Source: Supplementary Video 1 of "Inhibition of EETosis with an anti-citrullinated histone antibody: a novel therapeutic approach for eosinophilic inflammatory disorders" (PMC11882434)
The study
The authors purify eosinophils from the blood of healthy human donors, stimulate them to undergo EETosis (a lytic cell death in which chromatin is released as extracellular traps), and test CIT-013, a monoclonal antibody against citrullinated histones H2A and H4.

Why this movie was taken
It follows living eosinophils stimulated with the calcium ionophore A23187 in the presence of CIT-013 conjugated to HiLyte Fluor 488 (25 µg/mL in the medium). Cells were pre-stained with PKH26 (general cell membrane label) and SPY-650 (DNA dye) and plated on poly-L-lysine. The file has no caption; from the methods, green should be CIT-013, red PKH26 and blue DNA, but the colour assignment is inferred. Live confocal microscopy at 37°C, single merged panel, one image every 3 min according to the methods; 17 frames. No clock or scale bar is visible in the frames supplied. A magenta arrow, added by the authors, appears in the last frame; its meaning is not stated.

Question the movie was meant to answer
Does the labelled antibody bind to stimulated eosinophils, and if so when and where, relative to any changes in the cell's DNA and membrane?

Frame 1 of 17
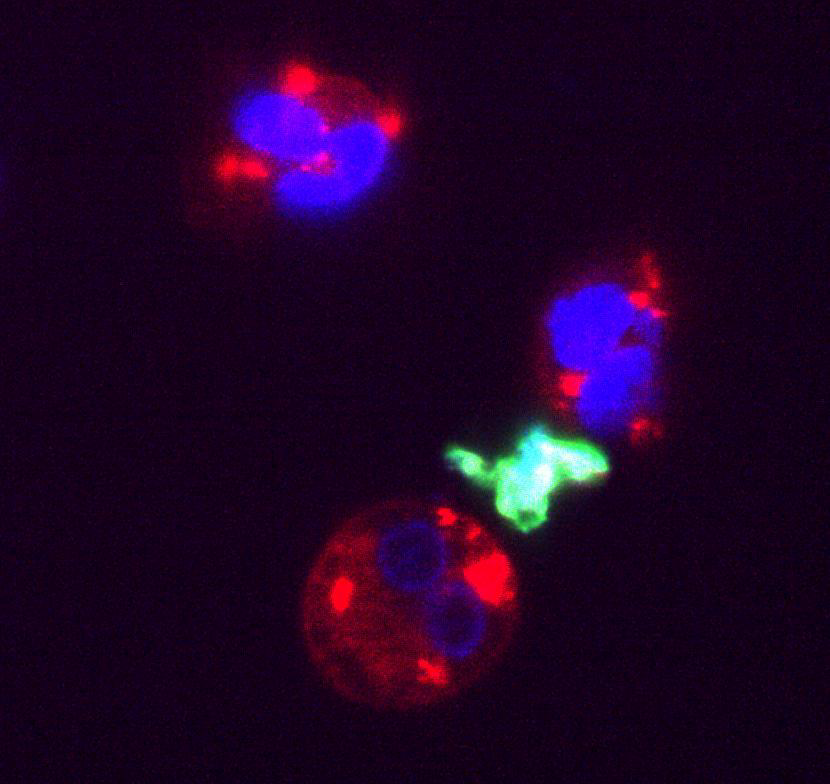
Human eosinophils carry a lobed, usually two-part nucleus in a granule-packed cytoplasm. A23187 floods them with calcium, which in granulocytes can activate PAD enzymes, chiefly PAD4, that convert histone arginines to citrulline and help loosen chromatin. In EETosis the nuclear envelope and plasma membrane then fail and chromatin reaches the outside. CIT-013 is an IgG in the medium and should not cross an intact membrane, so its binding needs two things: citrullinated H2A or H4, and a route to them. The movie tests when both are met.

The cells are already in different states. The large round eosinophil keeps two separate, rounded lobes with weak DNA signal concentrated at their rims, a smooth outline, and PKH26 in bright clumps, probably internalised membrane, as well as through the cytoplasm. The two other cells have much brighter, fuller lobes and little visible cytoplasm; they may be further along or simply take up more dye. None of the three shows CIT-013, so their histones are either inaccessible or not yet citrullinated. Between them, an irregular DNA-containing body without a recognisable cell outline is strongly CIT-013-positive, especially along its edge. It is probably chromatin from a cell that died before filming, and it shows that the antibody can bind exposed chromatin here.

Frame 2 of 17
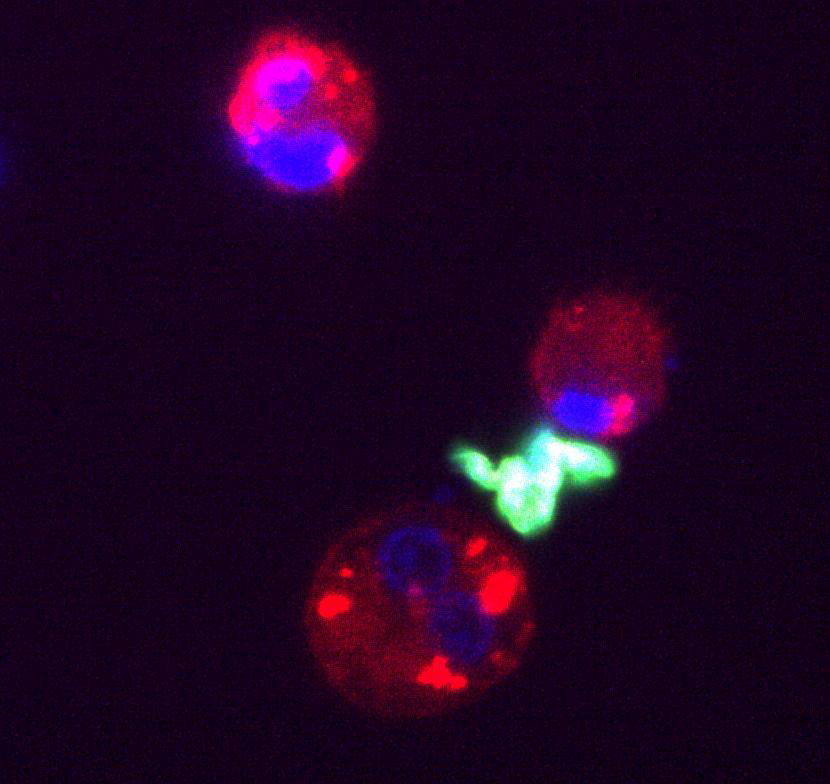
The two eosinophils with bright nuclei have rounded up within one imaging interval. Before, their lobes lay broad and flat with almost no cytoplasm in view; now each cell is a near-circular body with PKH26 through its cytoplasm, and the nucleus of the cell touching the chromatin body sits at one edge. Ionophore-driven calcium entry probably made them contract their actomyosin cortex and let go of the substrate. Rounding also lifts the cell through the confocal plane, so the smaller DNA area need not mean DNA was lost.

This changes my first reading: these two were probably spread and at an earlier stage, while the large cell, with its separate, rounded, dim lobes, is probably further along. That cell is at most slightly wider, and its lobes stay distinct.

CIT-013 still marks only the extracellular chromatin, so rounding alone has not given the antibody detectable access to citrullinated histones.

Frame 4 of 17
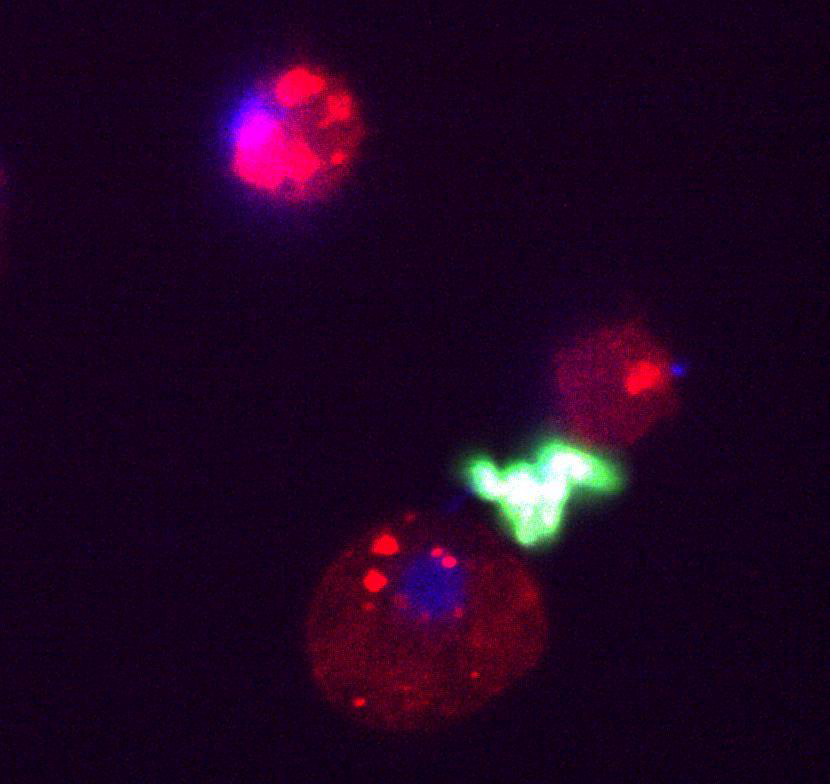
The large eosinophil may be losing its lobed nucleus, an early step in EETosis as chromatin loosens. Its two DNA-stained lobes have given way to one rounded body lying between their former positions, already single an image earlier, and the rim-concentrated DNA signal has become more even. However, this body is about as wide as one earlier lobe, so the second lobe may simply have moved out of the confocal plane. The neighbour beside the chromatin body also no longer shows its nucleus, without any visible DNA release, so cell movement or a focus shift is likely there.

The large cell has widened by about 5% and its PKH26 clumps are rearranged, probably as internal membranes move through the plane; swelling from calcium-driven ion and water entry is possible. Its outline remains continuous.

CIT-013 still labels none of the three cells. The extracellular chromatin looks fuller, but its edges have softened and its mean CIT-013 signal has not risen, so this is loss of focus rather than antibody penetrating further. The same shift makes the single nuclear body harder to trust. If the large cell's chromatin is loosening, that precedes detectable antibody access.

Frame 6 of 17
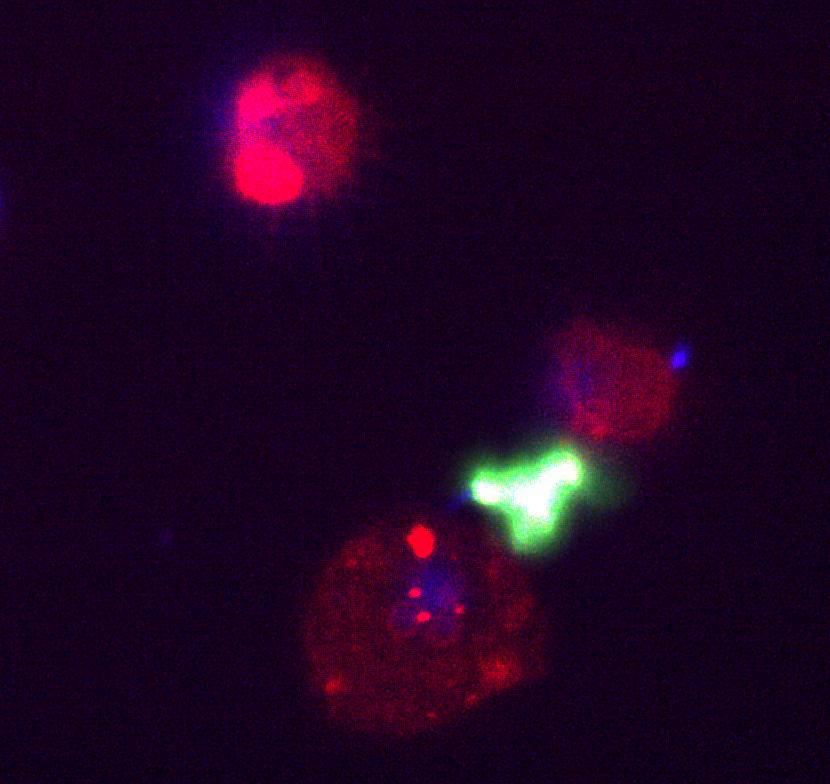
The large eosinophil's nucleus is probably still lobed, or has been reshaped without yet dispersing. What looked like one body now resolves into a brighter region with two fainter, rounded ones beside it, PKH26 spots lying among them. This weakens my suggestion that the lobes had merged; the earlier single body was probably one lobe in the confocal plane. The DNA signal is dimmer, which could mean looser chromatin or a focus change, but it stays clustered inside the cell.

The neighbour again shows faint DNA at one edge, so it had not lost its nucleus. The isolated eosinophil gathers PKH26 into two large masses on its nuclear side and shows faint radial threads, possibly retraction fibres left as it contracted.

CIT-013 still enters no cell: the large cell's outline is slightly angular on one side, but any change there has not detectably exposed citrullinated histones. The chromatin body's fading side arm probably left focus.

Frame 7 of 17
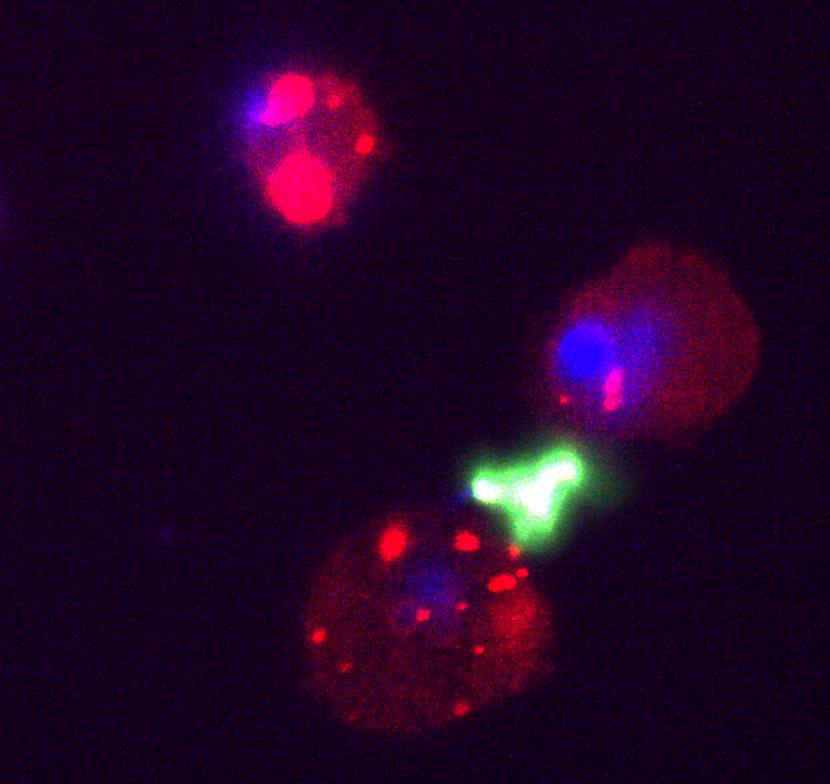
The eosinophil beside the chromatin body has swollen or flattened abruptly: within one interval its outline goes from a compact body to a broad, rounded cell nearly as wide as the large eosinophil, with thin, even PKH26 signal. Sustained calcium probably weakened its actin cortex, letting it swell as ions and water entered or spread on the poly-L-lysine. Having gone from flat to rounded to wide, it now resembles the large cell, which supports my view that the large cell was ahead.

Its DNA is strongly visible again, so the nucleus had been largely outside the plane. One lobe is compact, round and evenly stained; beside it lies a broader, dimmer DNA haze, either loosening chromatin or a second lobe out of focus.

The isolated eosinophil remains contracted around its PKH26 masses. The large cell shows more PKH26 clumps, but its DNA stays faint and central. CIT-013 remains confined to the extracellular chromatin, so this widening did not measurably open the neighbour's chromatin to antibody.

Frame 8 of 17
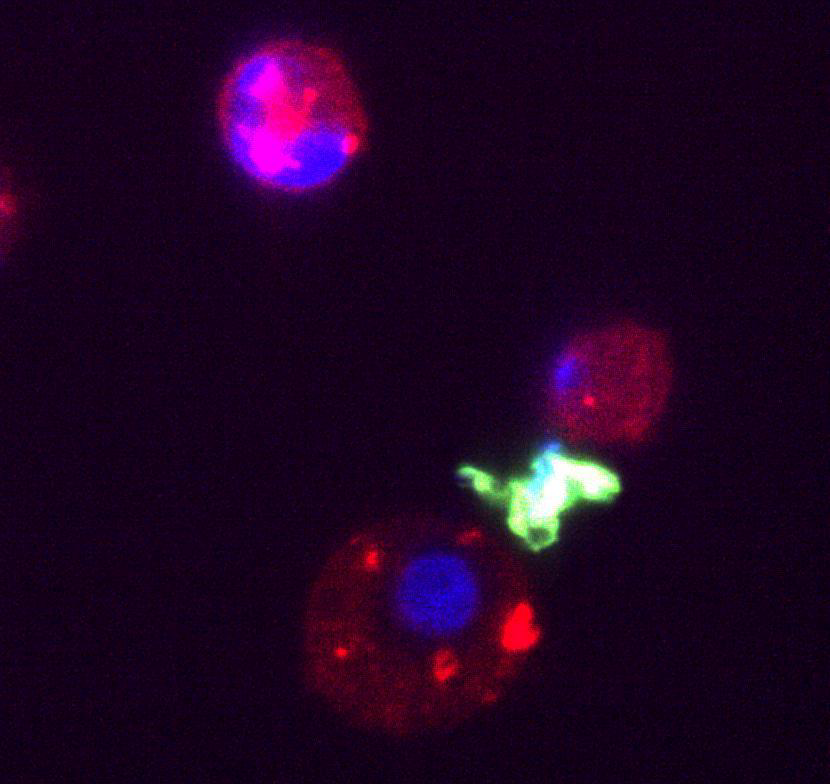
The large eosinophil's nucleus now appears as one smooth, rounded body with finely even DNA staining and no rim. In the first image, at similar focus, it was two rim-stained lobes; the present disc covers roughly a third more area than either. That fits the chromatin loosening, loss of lobes and rounding seen by electron microscopy early in EETosis (PMC9301467), inside a nuclear boundary that still holds, although a rotated single lobe is not excluded. The jump in brightness since the last image partly reflects focus. The cell outline stays continuous and CIT-013 is absent, so any remodelling has not yet given the antibody detectable access.

The neighbour is compact again, with only a small patch of DNA at its edge. Its widening happened without a focus change and so was a real spread or bulge, but the plane has now moved: it may have retracted, or the broad part may lie at another level. The isolated eosinophil shows bright, lobed DNA around central PKH26 membrane, so its nucleus had been out of plane.

In the extracellular chromatin, CIT-013 traces folds, a loop and the returned side arm. A DNA patch facing the neighbour binds less antibody, perhaps because its histones are less citrullinated or less accessible.

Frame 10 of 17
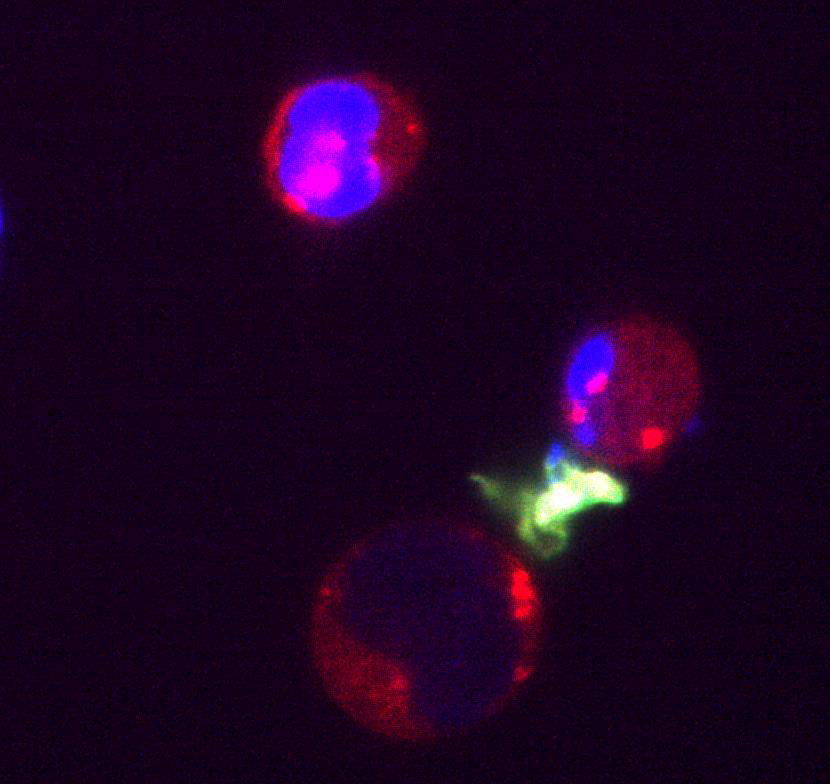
The large eosinophil's chromatin has burst out of its compact form and swollen through most of the cell within one imaging interval. An image earlier the nucleus was still smooth, rounded and well bounded; now a faint DNA signal covers roughly five times that area, and PKH26 cytoplasm is squeezed into a crescent on one side and a thin rim with clumps on the other. Dilution of the same DNA could explain the dimming. A vacuole could also exclude PKH26, but the DNA signal inside argues against it. The envelope has probably ruptured, since in neutrophil NETosis decondensing chromatin then swells entropically to fill the cell. This supports my reading that the smooth nucleus held loosening chromatin.

The cell's outline stays round, continuous and no wider, and CIT-013 does not label this chromatin, so the plasma membrane probably still bars the antibody; citrullination itself remains untested. The other two eosinophils keep distinct, brightly stained lobes, so they lag behind.

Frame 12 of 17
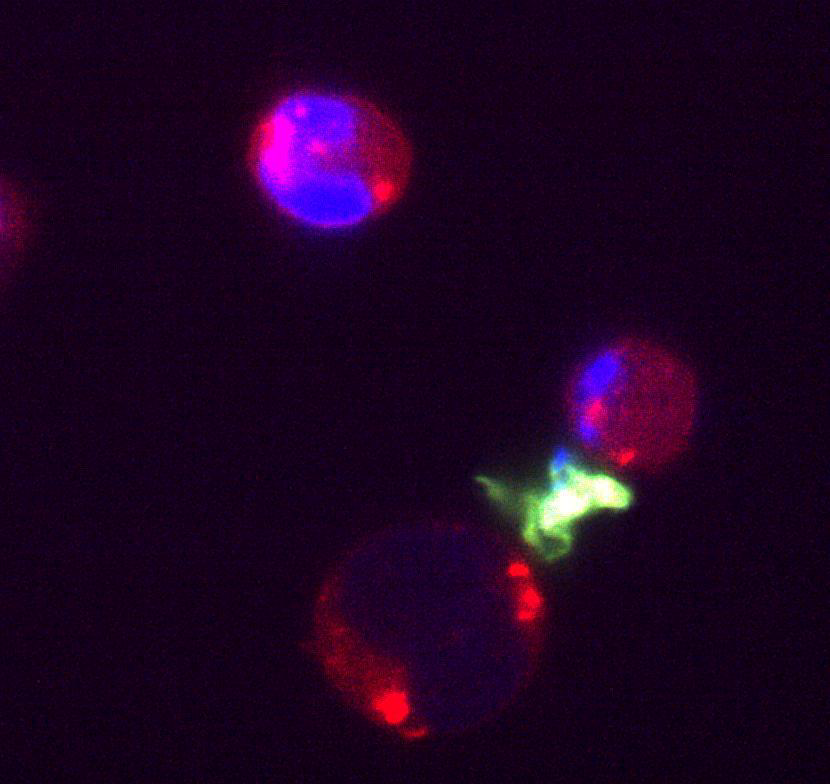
The large eosinophil has entered a holding phase: its chromatin has expanded but is still enclosed. After the burst within one interval, the faint DNA signal stays spread through most of the cell over about six minutes, which makes a passing focus shift a poor explanation and supports real decondensation. The cell outline is no wider, so the plasma membrane and what remains of the cortex probably still resist the swelling chromatin.

The PKH26 crescent has thinned, and a bright mass that appeared in it now lies near the cell edge. Expanding chromatin may be pressing internal membranes outward, though some of this could be movement through the plane. The rim is faint in places and slightly uneven beside the crescent, but there is no visible breach. CIT-013 remains absent from this chromatin, so its dispersal precedes detectable antibody binding.

The other two eosinophils keep distinct, dense lobes. The neighbour briefly showed several lobes before returning to its edge-on view, which fits rotation or a focus change rather than nuclear remodelling.

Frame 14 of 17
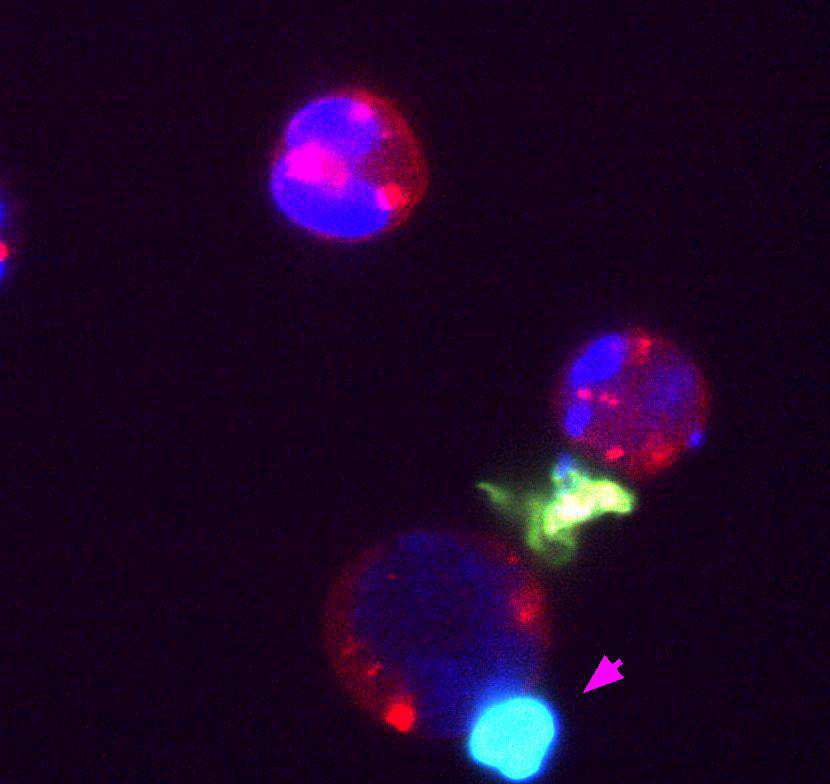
The large eosinophil has probably reached the release step: its plasma membrane gave way at one place and chromatin herniated out, where antibody bound it. Within one interval, a compact, intensely DNA-stained body strongly labelled by CIT-013 appeared at the cell's margin, where only a thin PKH26 rim had been; its labelled outline then holds for three minutes. It also carries PKH26, weak at first but nearly doubled in those minutes while CIT-013 did not rise. It is therefore not a clean naked plug; membrane fragments or their dye are probably collecting on it.

The chromatin left inside has brightened to about two and a half times its earlier DNA signal, most strongly toward the body and only within the cell outline, while the older chromatin did not brighten. That fits a breach joined to the body, perhaps letting in more DNA dye. CIT-013 labels none of this interior beyond a faint fringe beside the body, so the breach is probably small and plugged, or internal histones remain masked or less citrullinated. The exit itself was not caught, so a dead cell's nucleus drifting in remains possible; the authors' arrow, present since the body appeared, does not settle this.

The neighbour shows extra dim DNA and a small spot at its edge, perhaps from a focus shift. It and the isolated eosinophil remain antibody-negative, with dense lobes.

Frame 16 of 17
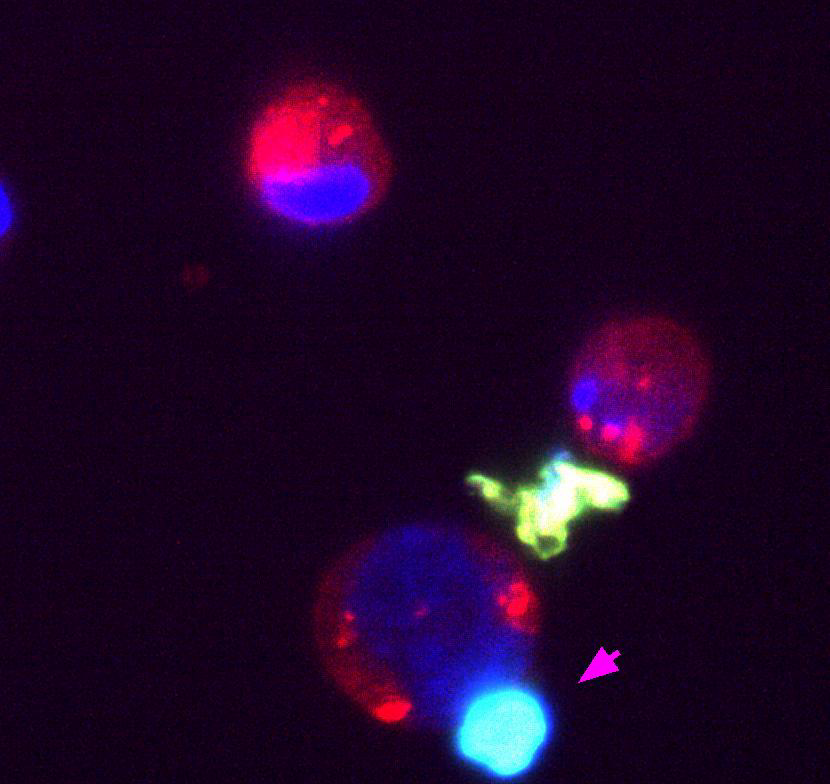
The large eosinophil's chromatin remains only partly out: the CIT-013-positive body neither spreads into a net nor moves off, but the cell behind it keeps changing. The chromatin inside has brightened steadily, to about four times its DNA signal before the body appeared. The signal grades from the body into the cell and stops at the cell outline; at the same distance on the outside it is near background, so glow from the body alone cannot make this bridge. A chromatin neck with dye entering through the breach is the likeliest reading; chromatin gathering into the plane could add to it. A dead cell's nucleus merely lying beside the cell explains it less well.

The body holds its place on the cell margin, moving only with the general drift of the field. Its CIT-013 area is about a tenth larger, mainly toward the cell, and its PKH26 keeps rising. The faint CIT-013 fringe inside the cell beside it has strengthened slightly, though blur could contribute, while most of the dispersed chromatin remains unlabelled and the cell round. Antibody access therefore still looks local, with no general collapse of the membrane barrier.

The isolated eosinophil now shows one dense lobe beside its PKH26 mass, and the neighbour a single small one. The old chromatin sharpened at the same moment, so a focus shift or rotation probably explains this. Both remain antibody-negative.

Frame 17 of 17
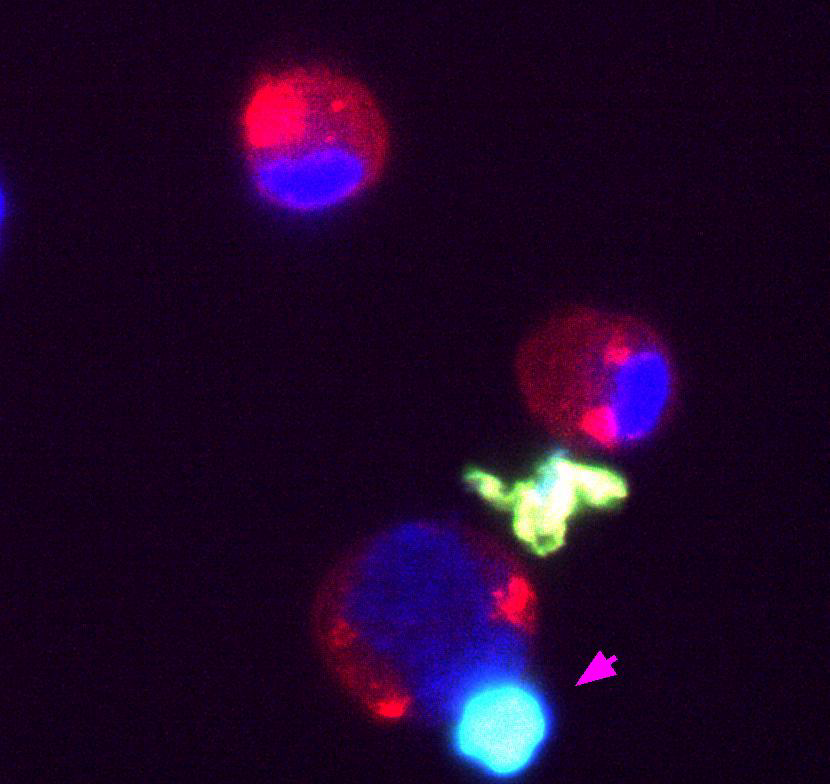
The neighbouring eosinophil has rolled or shifted on the substrate with its nucleus intact. Its outline moves well beyond the general drift, and a dense, sharply bounded lobe now lies on the side opposite the small DNA patch seen three minutes ago, with the PKH26 masses rearranged beside it. Because the cell itself moved, rotation now explains its changing nuclear views better than focus alone. It is probably loosely attached, pushed by its remaining cortex or by the medium. It stays CIT-013-negative even beside labelled chromatin, as does the isolated eosinophil.

The large cell still shows only partial release. Its interior DNA signal has reached almost five times the level before the body appeared, while the CIT-013-positive body has enlarged by only about an eighth in twelve minutes and has not spread. Continued brightening points to a lasting breach rather than a resealed membrane, yet antibody does not follow the DNA signal into most of the cell. If that body is its own chromatin, dispersal preceded detectable binding by about nine minutes, and access was the limiting step. CIT-013 inhibits trap formation by neutrophils (PMC13657913), so the antibody itself might be restraining release. The movie ends without showing full lysis or a spread trap.

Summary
Ionophore-driven calcium entry can activate PAD enzymes, which citrullinate histones and help loosen chromatin. CIT-013 then needs a route to those histones. At 0 min it marked only an irregular extracellular chromatin body, probably from a cell that died before filming. Two eosinophils rounded up by 3 min, and one of them briefly widened at 18 min; both kept dense, antibody-negative lobes to the end. Their changing nuclear views fit rotation and focus shifts.

The large eosinophil went further. Its two dim, rim-stained lobes gave way to one smooth, rounded nuclear body by 21 min. By 27 min faint DNA filled most of the cell, about five times the earlier nuclear area, and squeezed PKH26-stained cytoplasm to the margin, probably after the nuclear envelope failed. The cell outline held, without CIT-013. At 36 min a compact DNA body, strongly CIT-013-positive, appeared at its margin, probably chromatin herniating through a local membrane breach. From then until 48 min the interior DNA signal rose to almost five times its earlier level, graded from the body, and the body gained PKH26. The body did not spread, so no full lysis or open trap was seen.

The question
Partly. CIT-013 clearly binds extracellular chromatin, since the old body is labelled from frame 1. Intact eosinophils stay negative, and so does dispersed chromatin still enclosed in the large cell (frames 10–12). New binding first appears in frame 13, about nine minutes after dispersal, on DNA at that cell's margin, and persists through frame 17. This supports binding after nuclear breakdown and local membrane failure. A DNA bridge confined to the cell outline, and interior brightening that begins with the body, favour it being the cell's own chromatin. However, neither the exit nor a membrane gap was caught, only one cell progressed, and a dead cell's nucleus drifting in is not excluded. No unstimulated, PAD-inhibited or isotype-antibody condition is shown, so dependence on stimulation and citrullination is untested, as is any effect of the antibody on release.

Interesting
1. The marginal body is compact and far brighter for DNA than the large cell's nucleus ever was, and the interior DNA then brightened instead of being drained. Dye entering through the breach could explain both; a nucleus from another cell would explain only the body. Moderately confident it is a tethered plug; fast z-stacks with photoconvertible histone would trace its origin.

2. Most enclosed chromatin stays unlabelled beside the presumed breach, apart from a faint CIT-013 fringe next to the body. The plug may let small dye through but hold back IgG, or internal histones may be masked or less citrullinated. The absence of label away from the body is fairly certain, its cause is not. An impermeant DNA dye, a fluorescent IgG control and CIT-013 staining after permeabilisation would separate these.

3. One patch of the old chromatin, facing the neighbouring cell, binds less CIT-013 relative to DNA in frames 8 to 16. Citrullination could be uneven, or granule proteins could block access. Low to moderate confidence; co-stain for total histone, citrullinated H4 and major basic protein.

